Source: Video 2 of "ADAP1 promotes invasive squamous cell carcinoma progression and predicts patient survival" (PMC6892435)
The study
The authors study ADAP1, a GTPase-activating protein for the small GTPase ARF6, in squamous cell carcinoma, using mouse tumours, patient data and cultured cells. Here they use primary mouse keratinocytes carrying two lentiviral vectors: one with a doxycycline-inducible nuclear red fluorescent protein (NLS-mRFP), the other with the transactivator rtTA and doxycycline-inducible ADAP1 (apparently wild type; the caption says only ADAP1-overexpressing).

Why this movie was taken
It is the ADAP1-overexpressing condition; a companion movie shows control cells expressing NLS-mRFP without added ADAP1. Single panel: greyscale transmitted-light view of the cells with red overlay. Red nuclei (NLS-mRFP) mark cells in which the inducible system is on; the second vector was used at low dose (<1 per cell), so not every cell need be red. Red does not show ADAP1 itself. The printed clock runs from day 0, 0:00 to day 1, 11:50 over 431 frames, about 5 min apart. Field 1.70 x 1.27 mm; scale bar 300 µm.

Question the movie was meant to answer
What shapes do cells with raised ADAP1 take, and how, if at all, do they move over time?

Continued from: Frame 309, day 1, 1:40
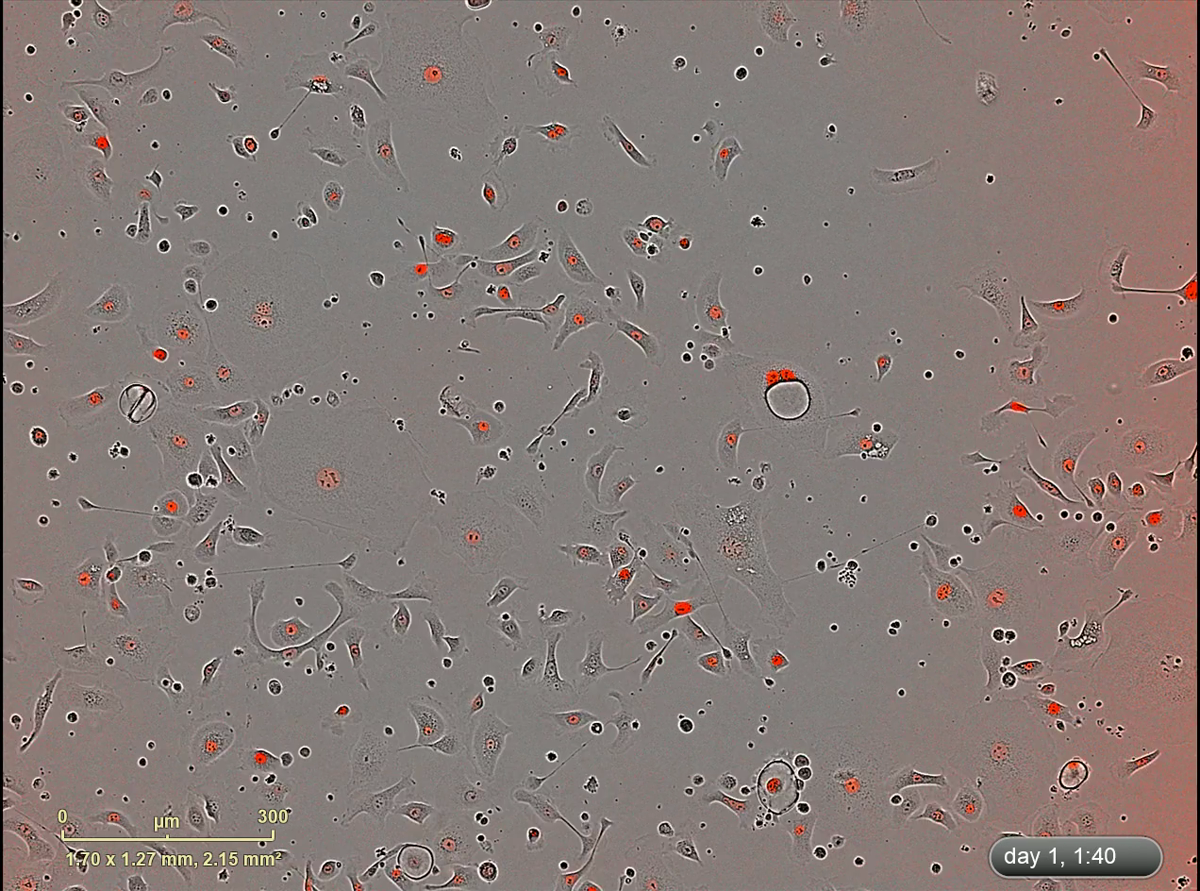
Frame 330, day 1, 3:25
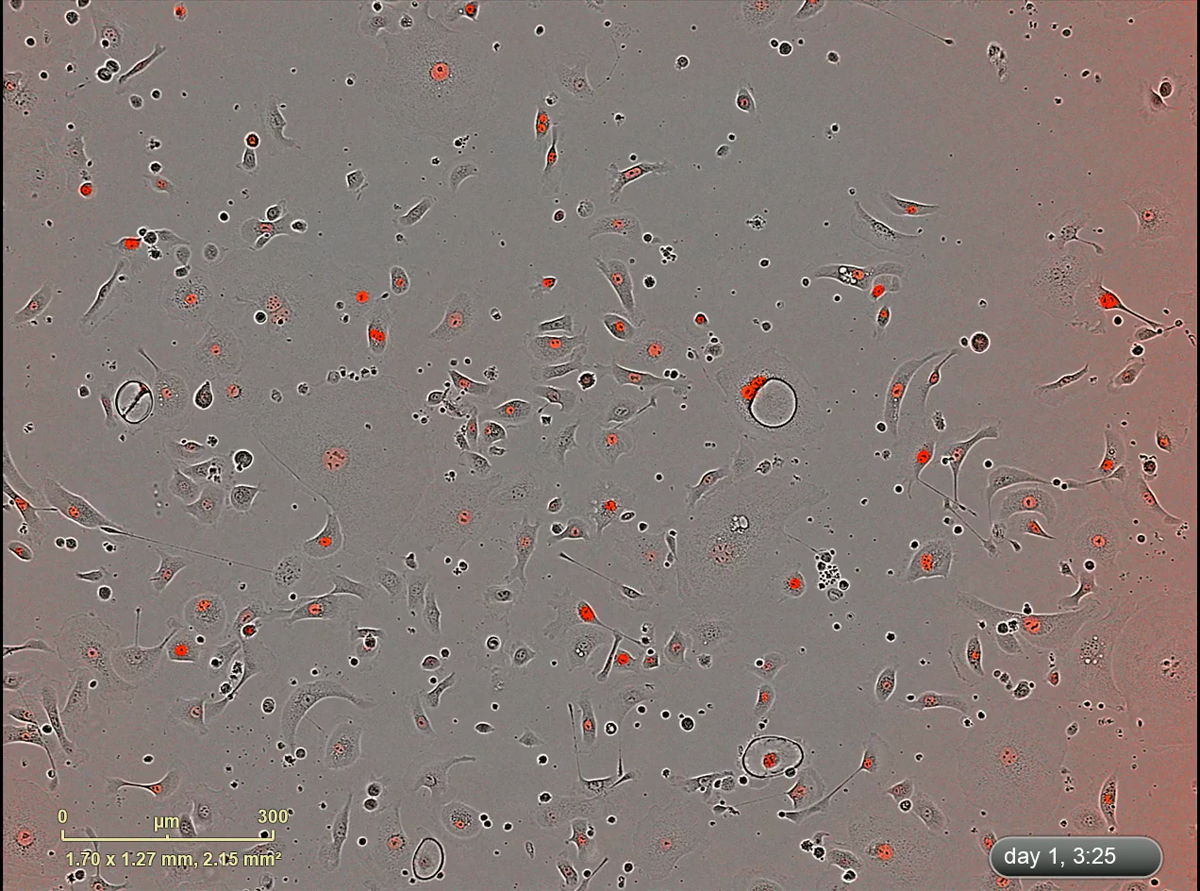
A small, brightly mRFP-labelled keratinocyte shows how fast these cells can go without a long tail. What is probably the same cell covers about 270 µm between 2:15 and 3:25, roughly 4 µm/min, staying compact as it passes a debris cluster. Its adhesions probably turn over quickly at both ends. Another bright cell on the same side of the field instead advances about 150 µm while its tail tip stays near where the body was at about 2:00, again fitting held rear adhesions. Similar induction thus accompanies both modes, although mRFP does not report ADAP1 dose.

A vacuolated cell beside the multilobed one curves into a crescent by 2:30 and ends about 240 µm away, so vacuolation does not prevent migration. The multilobed cell's vacuole is growing again, about a tenth wider than at 1:40, so its earlier slowing was temporary.

The huge, weakly labelled cell shifts its lamella to a new side while its nucleus stays almost in place. The vesicles that arrived with the granular cell stay beside that nucleus and coalesce into a few larger vacuoles. No second outline returns and no cell crawls back out, which favours engulfment and digestion, or fusion, over simple overlap. Still no sheet forms.

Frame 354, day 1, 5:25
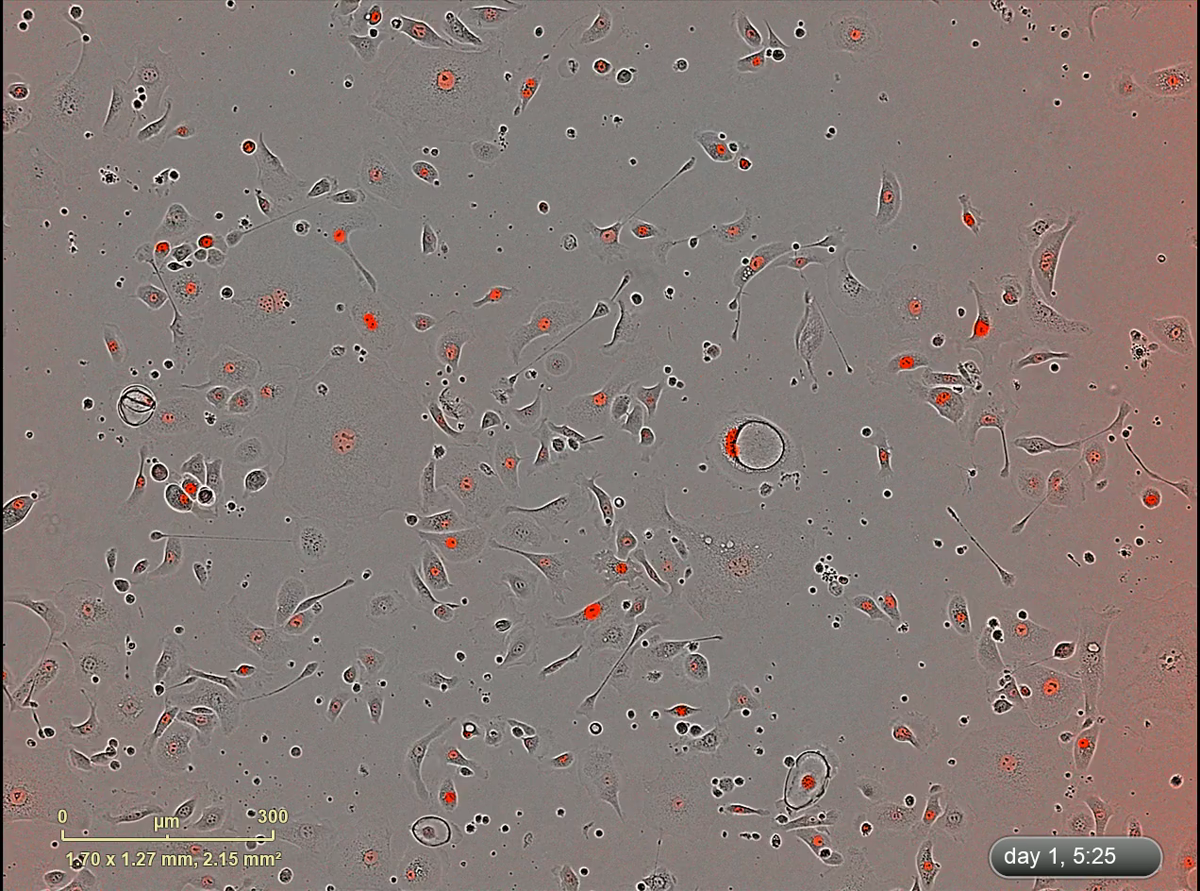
The keratinocytes can fill and clear vacuoles within hours. The vacuolated, mRFP-positive cell I noted as having migrated in a crescent shape rounds up by about 4:05, and its vacuoles merge into one by about 4:50. That vacuole, some 30 µm across, then shrinks step by step, is nearly gone at 5:10 and has disappeared by 5:15, while the same nucleus stays in place and the cell flattens. Shrinkage over about 20 minutes suggests fluid leaving, or membrane being pinched off or returned to the surface, more than a burst. In macrophages, ion efflux drives comparable macropinosome shrinkage [PMC9203271]; the route here is unknown.

The multilobed cell does the opposite: its vacuole persists near 70 µm, growing only slightly, while its lamella retracts and its nuclei flatten into a crescent; efflux probably fails to exceed uptake.

In the huge, weakly labelled cell, the vacuoles derived from the granular cell multiply by the nucleus, string out into a narrowing arm after 4:25, then dwindle as the cell flattens. Moving with its shape and then clearing fits digestion of engulfed material, although fusion of the two cells is not excluded. ARF6 affects such membrane traffic, but ADAP1's role here is a guess. Long tails recur, and no sheet forms.

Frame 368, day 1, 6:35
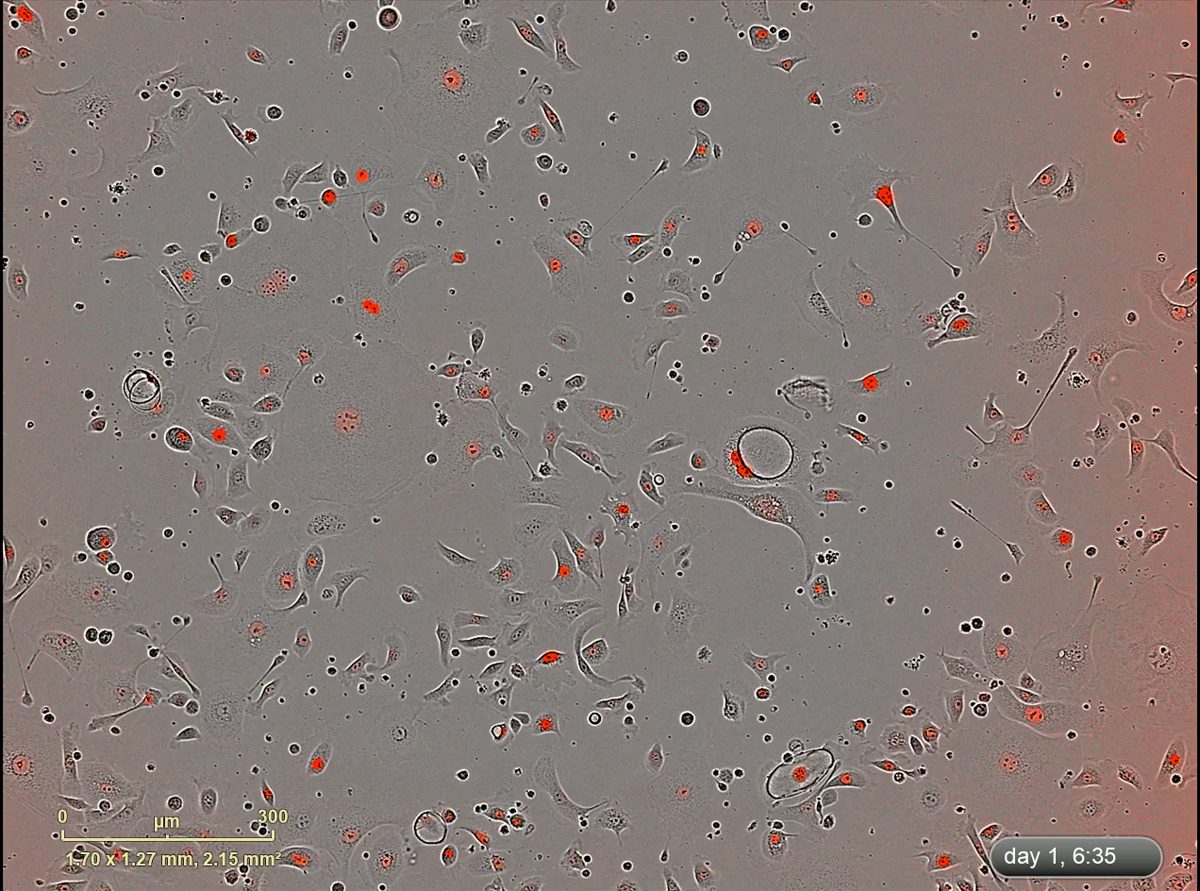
The huge, weakly labelled keratinocyte switches from spread and nearly stationary to polarised and migrating. Its lamella draws in after 5:35; by 6:10 the cell is a crescent, convex toward the multilobed cell, and by 6:35 its nucleus has moved roughly 90 µm that way. Contractility probably peels the rear off the substrate while protrusion persists ahead, leaving two anchored arms. The vacuoles keep pace with its nucleus and thin out, as expected if they now lie inside it.

Two bright mRFP-positive neighbours show different rear release. One stretches its tail until the tip lies about 130 µm from the nucleus at 6:00. Five minutes later that distance is about 60 µm and still shrinking, with the tip still attached to the cell, so this is rapid recoil rather than severing. The other covers about 230 µm, but its tail tip follows the body after 6:00. My picture of fixed tail adhesions is therefore too simple: some tails slide, probably as rear adhesions repeatedly slip or turn over.

The multilobed cell's vacuole widens little, although its nuclear cap shifts around it. The huge cell comes right alongside, yet no sheet forms.

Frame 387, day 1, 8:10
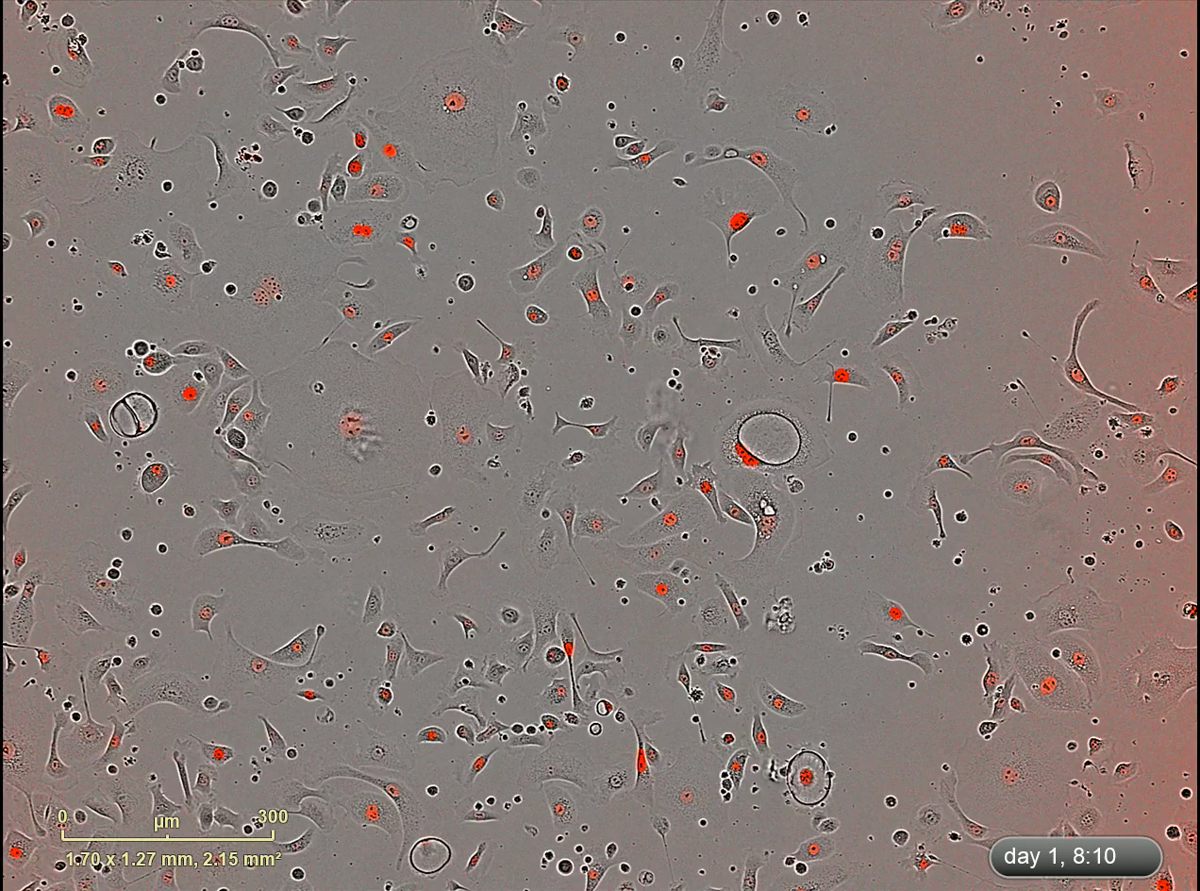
The huge, weakly labelled keratinocyte stops advancing once it abuts the multilobed cell. Its nucleus makes almost no net progress while its anchored arms give way to a single tail by 7:20, then to an elongated and finally a bent body. Contact may have locally suppressed protrusion, or the cell may simply have lost polarity; either way, the pair forms no visible junction. Its vacuoles, which I described as thinning, now enlarge and become fewer beside the nucleus, probably through fusion or fluid uptake, so this is a cycle rather than steady clearance.

A bright mRFP-positive cell completes a cycle of tail release and turning. Its tail shortens from roughly 140 µm at 6:50 to 90 µm at 7:20 and is gone by 7:40, with the knob moving toward the body. This favours sliding and retraction over severing. The cell then turns and trails a new, short tail behind a broad front by 8:10.

The multilobed cell's vacuole widens modestly and becomes oval. Still no sheet forms.

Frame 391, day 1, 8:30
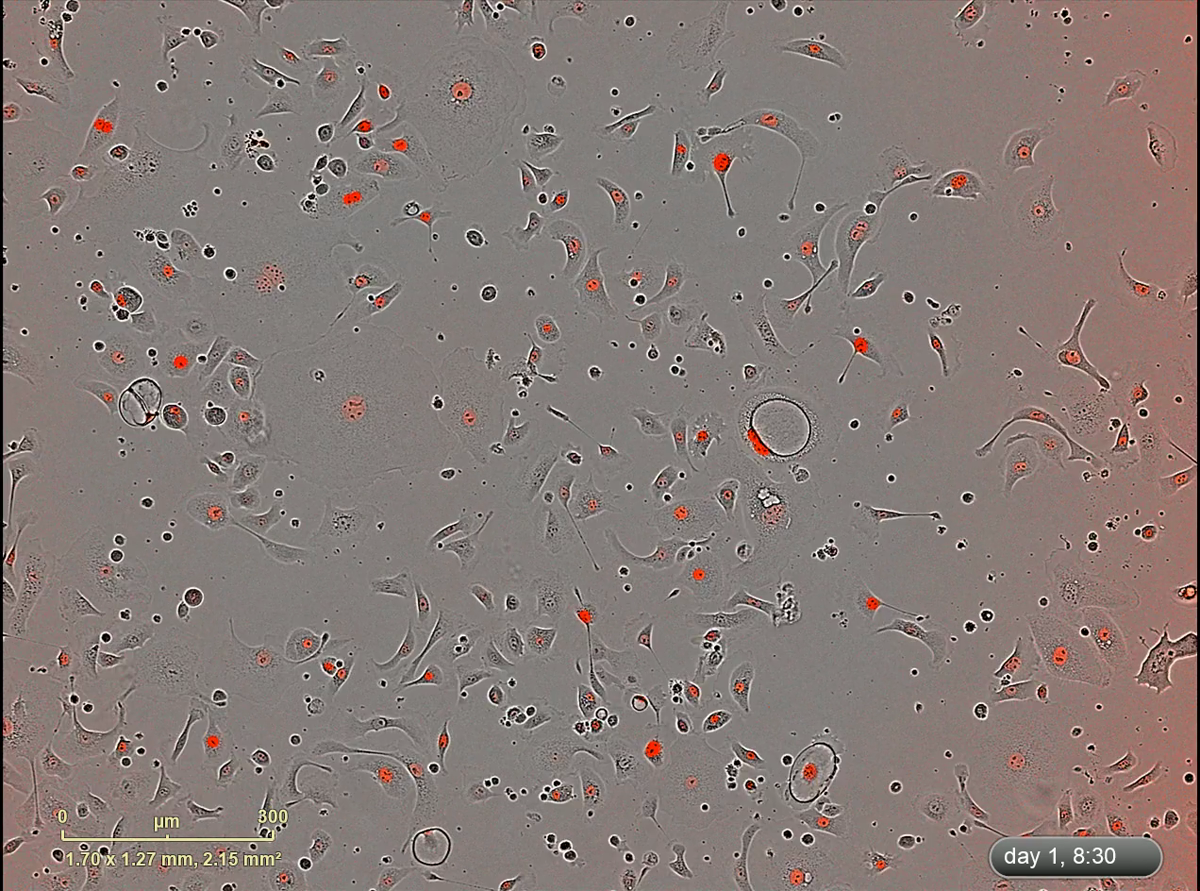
The bright mRFP-positive keratinocyte followed through tail retraction drags its new tail along as it migrates. The body advances roughly 75 µm in 20 minutes. The tail lengthens from about 55 to 80 µm by 8:20, then holds near that length because its tip slides forward too, by almost 50 µm. Rear adhesions thus slip or turn over, but probably engage enough to keep the tail taut.

Near the central crowd, a spindle-shaped cell becomes a crescent as it moves about 50 µm, its convex edge leading. Broad protrusion with a contracting rear would explain this fast switch. Elsewhere, a two-armed cell draws out until only a fine strand seems to join its nucleated body to a rod-shaped piece, possibly an early stage of severing.

The huge cell beside the multilobed one loses its bent shape and spreads again, so contact does not lastingly suppress its protrusion. The multilobed cell's vacuole rounds slightly without clear growth.

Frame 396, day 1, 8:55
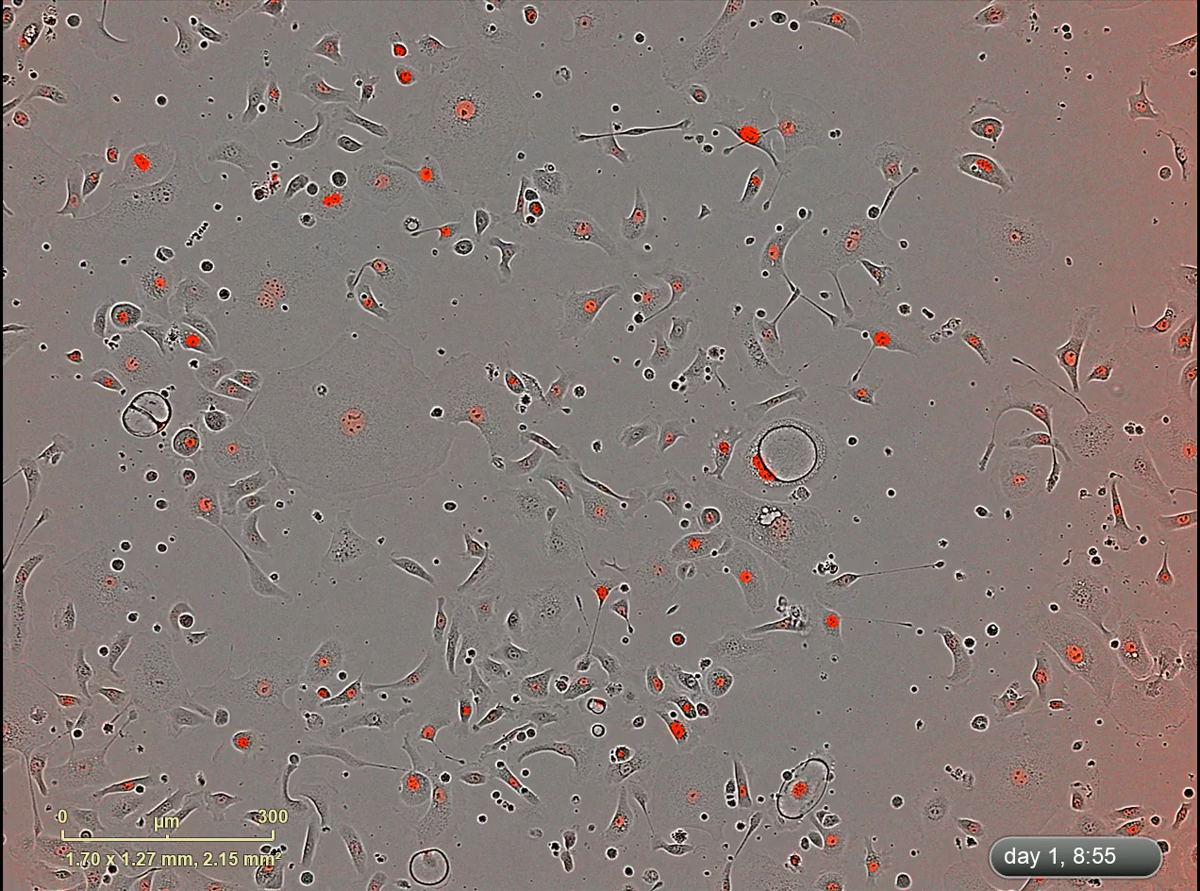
One slender, two-ended keratinocyte shows that not every long process here is a retracting tail. Its knobbed ends move apart in opposite directions, so it stretches from roughly 80 to 150 µm in 25 minutes with almost no net displacement. Two protruding, adherent ends probably pull against each other, leaving the cell without a dominant front; this qualifies my emphasis on trailing rears.

Nearby, a bright mRFP-positive cell does the opposite. Its tail, about 70 µm long measured from the nucleus, is gone by 8:35, implying fast recoil or severing. The compact body then moves roughly 75 µm and by 8:55 spreads several short arms against a curved neighbour, as if polarity is lost on contact. That neighbour also draws in its arms, but the two keep separate outlines.

The multilobed cell's vacuole stays near 80 µm, and still no sheet forms. Whether ADAP1 favours these unstable polarities cannot be told without the control.

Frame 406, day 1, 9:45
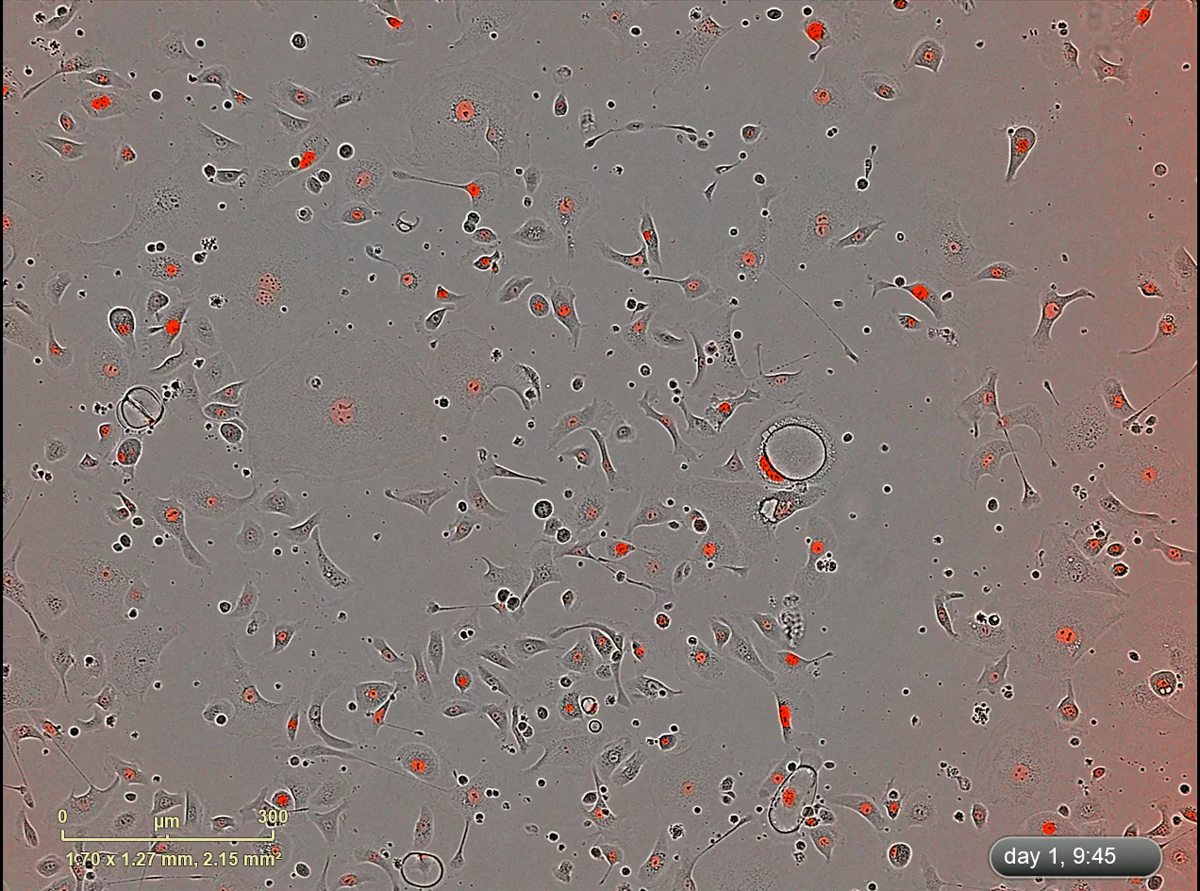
The keratinocytes again use more than one kind of rear release. An mRFP-positive cell above the largest flat cell advances about 75 µm while its tail tip barely shifts, so the tail roughly doubles to about 115 µm, fitting held rear adhesions. Another bright, flat cell, near the vacuolated pair, instead covers roughly 110 µm, a little over 2 µm/min, without keeping a long tail. Toward the edge of the field, a knob-ended tail of a flat, granular cell does the reverse: about 130 µm long at 8:55, it shortens to roughly 40 µm by 9:45 as its knob is drawn toward the cell. What is probably the slender two-ended cell noted before stays near 150 µm with little net movement, consistent with balanced traction at opposing ends.

The huge, weakly labelled cell draws in its outer side from about 9:05 and lies compressed beside the multilobed cell, keeping a broad lamella only on the other side. Its vacuoles are now one or two irregular spaces, probably merged and deformed as the cell body narrows. The multilobed cell's vacuole hardly grows, and no sheet forms.

